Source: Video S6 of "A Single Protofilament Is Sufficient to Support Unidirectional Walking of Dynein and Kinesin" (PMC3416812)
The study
The authors work with purified proteins, not cells. They compare how the motor proteins dynein and kinesin work on ordinary microtubules and on other tubulin polymers assembled with zinc (flat zinc-sheets and rolled zinc-macrotubes), which expose their protofilaments differently. Some polymers are fixed with glutaraldehyde (GA) to stop them falling apart.

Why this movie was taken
It is part of a set of gliding assays in which polymers, fixed or unfixed, are placed on motor-coated glass. Here the polymers are GA-fixed microtubules made from porcine brain tubulin. The glass carries recombinant rat kinesin-1 dimers (RK430-Avi), tethered through biotinylated BSA and streptavidin, with casein blocking and 1 mM ATP. The methods give dark-field microscopy for gliding assays, so the polymers should appear bright on a dark background, in greyscale and without a fluorescent marker. Single panel. Yellow scale bar 2 µm. Playback is sped up 40-fold; the frame interval is not stated and no clock is printed.

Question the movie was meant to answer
Do GA-fixed microtubules move on a kinesin-coated surface, and if so, how fast and along what kind of path?

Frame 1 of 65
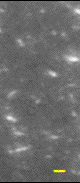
Kinesin-1 dimers, held on the glass by streptavidin, are the engines here, and glutaraldehyde-fixed microtubules are their cargo. In solution each dimer hydrolyses ATP and steps hand-over-hand, about 8 nm at a time, toward the microtubule's plus end. With the motors anchored, the same stepping should push the filament the other way, minus end first. Several motors usually share a filament, and because kinesin tends to follow a single protofilament, the filament should travel along its own axis.

Glutaraldehyde cross-links tubulin mainly through lysines. That stabilises the lattice, but it could also alter the surface kinesin grips or stiffen tubulin against small changes on binding. The assay asks whether the modified track still supports stepping, which also makes it a control for the fixed zinc polymers.

At this moment short microtubules are scattered over the surface at mixed orientations. Most elongated ones are roughly 1–2 µm long, with one near 3.5 µm low in the field. The brightest probably scatter more light because they are small bundles or aggregates, and the faint spots may be fragments or adsorbed protein. Scattered light does not reveal polarity or the motors, so one frame cannot distinguish gliding filaments from stuck ones.

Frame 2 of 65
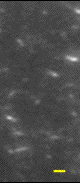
Most of the fixed microtubules stay attached without clear net travel over this interval. The long filament low in the field and its neighbours keep nearly the same positions and angles. Filaments free in solution would probably have drifted or rotated, so something is holding them: kinesin heads, perhaps, or non-specific sticking to the glass.

The elongated filament near the centre is a possible exception, as it shifts roughly 0.2 µm along its own axis, the direction expected if kinesin is pushing it. Two faint spots, one near the top and one left of centre, seem to move about 0.4–0.5 µm. They could be short gliding fragments or loosely tethered particles, and one step cannot tell these apart. Since neighbours hold still, whole-stage drift is unlikely.

The whole field dims together, so this is not tubulin loss. Without the frame interval, these small shifts give no speed, and continued axial movement is needed to establish gliding.

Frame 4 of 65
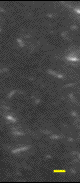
Kinesin-1 appears to be pushing a subset of the fixed microtubules, so glutaraldehyde has not abolished the track's ability to support stepping. The faint fragment near the top keeps its heading and advances about 0.5 µm in each of two successive steps. The one left of centre also continues in one direction, which favours motor-driven gliding over a tethered particle's back-and-forth wobble.

The central filament's bright leading end advances about 0.8 µm along its axis while its rear barely moves. A cross-linked microtubule cannot stretch like that, so a gliding microtubule is probably sliding off a stationary, dimmer one, with overlap having made the pair look shorter. The same may hold for the long object low in the field: its separate end spot closes up with the main shaft, so the earlier 3.5 µm length may combine two polymers.

The brightest objects stay put, perhaps aggregates stuck to the glass or held by inactive motors.

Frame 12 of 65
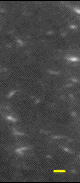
Kinesin-1 is clearly moving some of the fixed microtubules. The bright central microtubule has separated completely from its dim, stationary neighbour, which supports the earlier two-polymer reading. It glides on a nearly straight path at about 0.4 µm per frame for some 2.5 µm, then stops in the last frame or two near the right edge.

The top fragment runs faster, about 0.55 µm per frame, to a stationary spot where their scattered light now overlaps. The left-of-centre fragment keeps the same pace until it overlaps the dim central polymer. Motor speed at saturating ATP should be similar for all three, so the central microtubule was probably already held back by inactive motors, sticking or uneven lattice modification.

A microtubule that enters low on the right edge around frame 8 glides along its axis in roughly the opposite direction. Opposite headings argue against flow or stage drift and fit motors reading each filament's own polarity.

Low on the left, the small end spot creeps nearly 2 µm along the long polymer, so it is a separate, slowly moving fragment. Many other polymers remain fixed, so motility is real but not universal.

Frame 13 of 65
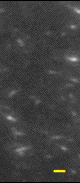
Kinesin-1 keeps pushing the fixed microtubule low in the field, the one that came in from the right edge. It advances about 0.5 µm along its own axis, keeping its heading and roughly its length. That is close to the top fragment's earlier step per frame, as expected if similar motors step at similar rates on both lattices. Its lack of sideways slip fits heads tracking along protofilaments, though one step cannot exclude slow rotation about the axis.

A neighbouring microtubule only about 2 µm away does not move measurably, and the bright microtubule that ran from the centre is still halted near the right edge. Motors are therefore working close to stalled polymers, so a general lack of ATP or active kinesin is unlikely; more probably those polymers are stuck to the glass, held by a few inactive heads, or unevenly cross-linked.

The faint left-of-centre fragment moves on past the dim central polymer by about 0.5 µm, so that polymer did not capture it. Most others show little displacement beyond flicker, and the fainter ones dim with the whole field, so their fading is not evidence of detachment.

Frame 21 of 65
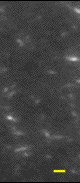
Kinesin-1 carries the lower fixed microtubule about 3.7 µm in eight frames, averaging nearly 0.5 µm per frame with no clear pause. Enough working motors therefore keep engaging the cross-linked lattice along this whole stretch. Its path bends gently and the filament turns with it, probably because its leading tip binds new motors slightly off its previous line. It passes the near end of its stalled neighbour without slowing, so that neighbour is a weak obstacle.

The bright microtubule halted near the right edge stays still until about frame 18, then resumes and leaves the field. A fixed microtubule can thus stall and recover, as if an inactive head or glass contact had let go. The top and left-of-centre fragments both pass their earlier overlaps and exit on the right.

High on the left, a very faint fragment glides about 4.5 µm toward the upper right. Behind it, a dim microtubule a few µm long enters the upper left corner and heads inward along its axis. Dim filaments may be single microtubules and the bright ones bundles. The small fragment has emerged on the far side of the long low polymer, then nearly stops. Most other polymers remain in place.

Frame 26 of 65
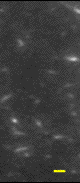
Kinesin-1 goes on driving the lower fixed microtubule, which covers about 2.2 µm in five frames, or roughly 0.45 µm per frame, in similar-sized steps. It pulls clear of the dim polymer it overlapped, so the two were not firmly joined. Its path and axis stay aligned, fitting axial propulsion rather than drift.

The bright object at the lower left shifts almost 1 µm, more than half of it in a single frame, then stops. Its outline shortens as its rear draws in, so it probably slipped or pivoted after one attachment released; this is not steady gliding. Not all the bright objects are permanently fixed, as I suggested earlier.

Above it, a rod about 1.5 µm long that had stayed put since the first frame is joined by two fainter spots, so their scattered light merges into a broad patch for two or three frames. The rod then emerges brighter and displaced about 1 µm along its own axis, toward the left edge. Kinesin is probably pushing it now that a restraint has gone. The arriving polymers may have loosened it or become bundled with it, but the overlap hides which.

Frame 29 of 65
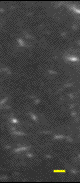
Kinesin-1 keeps driving the lower fixed microtubule, which covers about 1.4 µm in three frames. Its mean of nearly 0.5 µm per frame is close to the earlier rate, though individual steps vary more, partly because its dim ends are hard to place. It still travels along its axis and is now clear of other polymers, so a length near 1–1.5 µm is enough for motors to hold it while stepping.

The released rod at the left edge lingers for about a frame, then slides roughly 0.7–1 µm further along its axis, partly out of view. Sustained axial motion over several frames favours motors pushing it over a single slip. Its heading differs from the first filament's, again favouring filament polarity over flow.

The small fragment below the long low polymer starts moving again after several frames nearly at rest, and covers about 0.5 µm. It crossed that polymer earlier in the same general direction, so this is slow, interrupted gliding rather than wobble on a tether. The brightest polymers remain held.

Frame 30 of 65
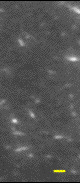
Kinesin-1 keeps stepping along the lower fixed microtubule and pushes it about another 0.5 µm toward the upper left, along its own long axis. This single step falls within its earlier range of about 0.3–0.6 µm, so there is no sign that glutaraldehyde cross-linking has left it stalling or losing its motors. Its heading barely changes, so the earlier bend has eased into a nearly straight stretch, probably because the motors now reached by the leading tip lie close to its line.

The rod at the left edge shifts roughly 0.2–0.3 µm further out of view, which fits continued gliding, although its hidden end prevents a reliable rate. The small fragment below the long low polymer moves a little under 0.2 µm in its established direction. It is less than half as fast as the free-running microtubule, as expected if a few inactive heads or glass contacts drag against working motors.

The brightest polymers and the stalled neighbours hold their positions. The whole field brightens together, so their stronger signal does not mean added tubulin.

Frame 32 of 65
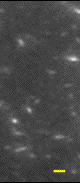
Kinesin-1 keeps driving the lower fixed microtubule up and to the left along its axis, by about 0.4–0.5 µm in each of two frames. Similar steps over so many frames suggest that the cross-linked lattice still supports sustained stepping. The microtubule looks more compact than before, but a fixed polymer is unlikely to be shortening; its dim end has probably sunk into the darker background, or one end has lifted from the glass.

The rod at the left edge has almost left the field, consistent with continued gliding. At the upper right edge, a faint object edges into view by roughly 0.4 µm and may be another gliding fragment, while the bright polymer in the upper right corner stays held.

The small fragment below the long low polymer advances about 0.3 µm over the two frames, still in its own direction. Its slow but persistent travel fits working motors pulling against a restraint. Most other polymers stay held.

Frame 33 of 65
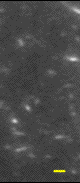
Kinesin-1 pushes the lower fixed microtubule on by about another 0.5 µm, up and to the left along its axis. The step is close to the preceding ones, so the motors it meets are still engaging the cross-linked lattice without a detectable pause. Its bright part stays about as compact as in the last frame, and that short contact evidently remains enough to keep it on the surface. A dim polymer about 1.5 µm away holds its place as the microtubule passes, as expected if each filament's motion depends on its own attachments to the glass.

The bright polymer in the upper right corner also keeps its position. The faint object that entered at the upper right edge advances less than 0.2 µm, too little in one step to count as gliding. The small fragment below the long low polymer does not move at all in this frame; after its steady crawl, this may be the start of another pause.

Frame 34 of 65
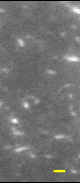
Kinesin-1 pushes the lower fixed microtubule another 0.5 µm or so, still up and to the left. This is in line with its recent steps, so motor turnover beneath it remains smooth: as heads at the trailing end let go, the leading end must be finding enough active ones to avoid a pause. Its path may be steepening slightly, but one short step from a compact filament cannot establish a turn.

The bright polymer about 3 µm away and the dim, two-part polymer beyond it hold their places, so this is propulsion of a single filament rather than local flow. A weak signal persists at the left edge where the earlier rod was leaving, so that rod may have slowed or stopped there, or another held polymer may lie at the edge.

The upper-right objects stay put, and the fragment below the lower-left object moves less than 0.2 µm. The general brightening affects the background too, so it does not indicate newly bound microtubules.

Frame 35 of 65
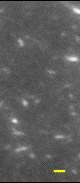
Kinesin-1 keeps the lower fixed microtubule gliding, by about another 0.5 µm up and to the left, within the uncertainty of placing such a compact filament. Its heading is steep, and its slightly elongated outline tilts the same way. That again fits propulsion along the protofilaments, with the leading tip probably being guided by each new motor it catches.

The dim two-part polymer, whose nearer part is only about 1.5 µm away, and the brighter polymer below both hold their places, so no local flow is carrying this microtubule. The signal at the left edge also stays put, which suggests a held polymer there, or that the departing rod has stalled, rather than continued gliding. The small fragment below the long low polymer does not move measurably and remains paused. Dimming affects the whole field, so it does not report loss of tubulin.

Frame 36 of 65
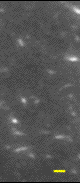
Kinesin-1 pushes the lower fixed microtubule another 0.5 µm or so, up and to the left. That restores its usual step after the slightly shorter last one, which was therefore probably placement error rather than the start of a stall. Its outline still tilts along its steep path, so the motors continue to drive it lengthwise along the protofilaments.

The dim two-part polymer beside it stays in place and now looks joined by a faint arch, so it may be one hooked polymer rather than two pieces. To the right of centre, another faint, stationary polymer shows more clearly as an arc about 2 µm long. Microtubules are normally almost straight over this distance, so these shapes probably reflect polymers fixed or pinned while bent, or imperfect lattices; end-to-end neighbours could look similar.

The left-edge signal and the fragment below the lower-left object show no clear advance.

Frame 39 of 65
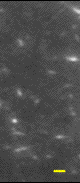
Kinesin-1 carries the lower fixed microtubule about 1.4 µm further up and to the left in three frames, with steps of roughly 0.4, 0.6 and 0.4 µm. The mean stays near 0.5 µm per frame, so the uneven steps are probably placement error rather than changes in motor speed. Its outline remains tilted along its steep path as it leaves the dim two-part polymer behind, which still fits lengthwise propulsion.

A second, much dimmer microtubule, the one that entered high on the left, is gliding down through the upper middle of the field at about the same rate, also lengthwise. Two filaments with nearly opposite headings and equal speed point to a common motor stepping rate.

The small fragment below the long low polymer restarts after about five frames at rest and moves about 0.5 µm in its earlier direction. Active motors are probably pulling it against inactive heads or sticking to the glass, and move it whenever the restraint lets go.

The hooked and arced shapes do not stay clear as the field dims, so bent polymers remain uncertain. The brightest polymers are still held.

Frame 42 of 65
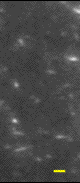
A relay of kinesin-1 dimers is still carrying the compact fixed microtubule, which advances another 1.5 µm or so in three even steps of about 0.5 µm. It has now covered roughly 16 µm since it entered from the right edge. In other work a single kinesin-1 walks about 1 µm on average before letting go [PMC4453223], so successive motors must be taking over as earlier ones detach. The glutaraldehyde-fixed lattice evidently offers usable binding sites well after each handover. The heading steepens slightly again, continuing the gentle curve, with the outline still tilted near the path.

The small fragment below the long low polymer moves about 0.6 µm further in its own direction, nearly opposite to that microtubule. Its steps shrink from about 0.4 to under 0.2 µm, so drag or inactive heads may be stopping it again, though its faintness limits precision. The brightest polymers remain held.

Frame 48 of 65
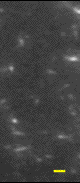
Kinesin-1 keeps the compact fixed microtubule gliding for about another 3 µm in six frames, still near 0.5 µm per frame, bringing its path to roughly 19 µm. Its steep heading keeps turning slowly toward straight up. In the last few frames the microtubule draws alongside the dim polymer held at the left edge, their scattered light partly merging, yet it passes without a stop or clear deflection. The dim polymer probably does not block the motors, or lies just beside the path.

The small fragment below the long low polymer has stopped again, shifting little more than 0.1 µm over the whole interval. Its shrinking steps therefore look like the approach to a stall, probably because inactive heads or glass contacts outweighed the active motors. Continued gliding nearby argues against ATP running out.

The faint object that entered at the upper right edge has kept creeping, about 0.7 µm in these six frames, in one direction but at only a quarter of the free rate. It too is probably pulled against a drag. Most other polymers stay held.

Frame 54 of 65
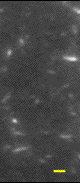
Kinesin-1 keeps the compact fixed microtubule gliding for about another 2.7 µm in six frames, in steps of roughly 0.4–0.5 µm, bringing its path to about 22 µm. It separates cleanly from the dim polymer at the left edge, which stays behind, so that polymer caught neither the microtubule nor its motors. The heading steepens toward straight up.

The small fragment below the long low polymer moves again, about 0.5 µm in its earlier direction, nearly all in the last two frames. An inactive head or glass contact probably let go while working motors stayed bound.

Further down the left edge, a rod slides into view by roughly 0.9 µm, on the same line and at the same angle as the rod that left there earlier. Kinesin pushes a given microtubule only one way, so this is either another microtubule of opposite polarity or the same rod being pulled or diffusing back without motor drive. Its return is much slower than free gliding.

The bright polymer low on the right, which has crept about 1.5 µm since the start, shifts another 0.5 µm or so along its axis. It was therefore never fully held, only strongly hindered.

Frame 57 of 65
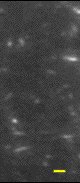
Kinesin-1 dimers keep handing the compact fixed microtubule from one to the next, carrying it about 1.5 µm in three nearly equal steps of 0.5 µm, for a total path of roughly 23–24 µm. Its heading has now turned from steeply leftward to almost straight up the field, extending the gentle curve. It comes level with the bright polymer held about 2 µm away, which stays put, so passing it does not alter the motors' pace.

The small fragment below the long low polymer moves about 0.6 µm in its earlier direction, in two larger steps and then almost none. At its best it approaches the free-running rate, so its slow average probably reflects intermittent braking by inactive heads or glass contacts rather than uniformly slow motors.

The rod from the left edge comes in another 0.4–0.5 µm along its axis, still opposite to the way the earlier rod left, so kinesin alone does not explain it if it is the same filament. The polymer low on the right creeps on by about 0.3 µm, well below the free rate, which fits motors working against a lasting restraint.

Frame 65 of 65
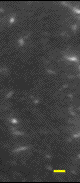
Kinesin-1 still drives the compact fixed microtubule without a detectable pause, about 4 µm in eight frames, still near 0.5 µm per frame. Its path reaches roughly 28 µm as the gentle curve passes straight up and begins to lean right, leaving its stationary neighbour behind.

The bright microtubule low on the right keeps creeping at first, then slides about 1.4 µm along its axis in the last three frames, close to the free-running pace, leaving a faint signal behind. Motors probably pulled it off a dim, held polymer or past its restraint. The dim microtubule gliding down from the upper field nears this spot at about the same time, but no contact or push is resolved.

The small fragment moves about 1 µm, then nearly stops. The rod at the left comes in a further 0.4 µm and halts close to where the earlier rod had been held, which makes a return of the same filament plausible but not proven. Glutaraldehyde-fixed microtubules thus do glide on kinesin-1, along smooth, gently curved paths, while many remain held. Speed in µm per second still needs the frame interval.

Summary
Glass-anchored kinesin-1 dimers use ATP to step toward the plus end of each fixed microtubule, so the filament should be pushed minus end first. Polarity is not marked here.

Over 65 frames, several microtubules glide along their own axes with different headings, while many neighbours stay held. A microtubule entering low on the right around frame 8 travels about 28 µm by frame 65, averaging 0.48 µm per frame with no detected pause; its course bends from leftward to upward and slightly right. A much dimmer one crosses the field from the upper left between about frames 15 and 62 at nearly the same rate, bending both ways. Faint fragments cross the upper field at 0.5–0.6 µm per frame. Successive motors probably share these long runs.

Other polymers are hindered. The bright central microtubule runs until about frame 11, halts, then leaves after frame 18. A small fragment low on the left moves about 8–9 µm overall with repeated pauses (frames 17–26, 32–37, 42–51). The lower-right microtubule creeps for most of the movie, then slides about 1.4 µm after frame 62. A rod at the left, held until frame 23, slides outward; a similar rod comes back along the same line after frame 43.

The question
The movie answers partly. GA-fixed microtubules clearly do move on kinesin: sustained axial gliding in opposite directions beside stationary polymers, in a field without measurable drift, argues against flow or stage drift. Paths are smooth and nearly straight over a few micrometres, with gentle bends over long runs (compare frames 21, 33, 39 and 65).

Speed is clear only per frame: about 0.5 µm for freely running filaments, less for hindered ones. With 40-fold acceleration, this equals roughly 0.012 µm/s multiplied by the playback frame rate, if no frames were dropped. In the companion movie of unfixed microtubules on kinesin (Video S5), filaments advance about 0.5–0.6 µm per frame, so fixation causes no large slowing if both movies share a frame interval, which is not stated. In other work unfixed microtubules glide at about 0.95 µm/s on a Drosophila kinesin-1 at 1 mM ATP [PMC3108588].

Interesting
1. Gliding and held microtubules coexist within a few micrometres. In the companion movies, rod-shaped polymers that stay put are common with GA-fixed microtubules on dynein (S2) too, but not evident with unfixed ones on either motor (S1, S5), where mainly compact spots persist. That points to fixation, perhaps sticking to glass or uneven cross-linking, rather than dead kinesin alone; with one field each, I am only moderately confident. Test by varying GA dose and checking sticking on motor-free blocked glass.

2. Hindered polymers stop and go: the central microtubule, the small fragment and the lower-right microtubule all recover after stalling or creeping. Active motors are probably pulling against restraints that release. The motion is clear, the restraint is inferred. The rod's apparent return matters because kinesin cannot reverse one filament; it may be a second microtubule, or one pulled or diffusing back. Test with polarity-marked microtubules, faster imaging and deliberate addition of inactive kinesin.

3. The longest run turns almost 80° one way in about 28 µm. Reported path persistence lengths of 0.1–0.5 mm on kinesin [PMC8866476] would typically give only about 15–30° over that distance, so a bend preserved by fixation or a lattice-related bias is possible. The dim filament bends both ways, which weakens a shared handedness, and this is one chosen path. Test by measuring curvature in many polarity-marked microtubules, fixed and unfixed, at several motor densities.

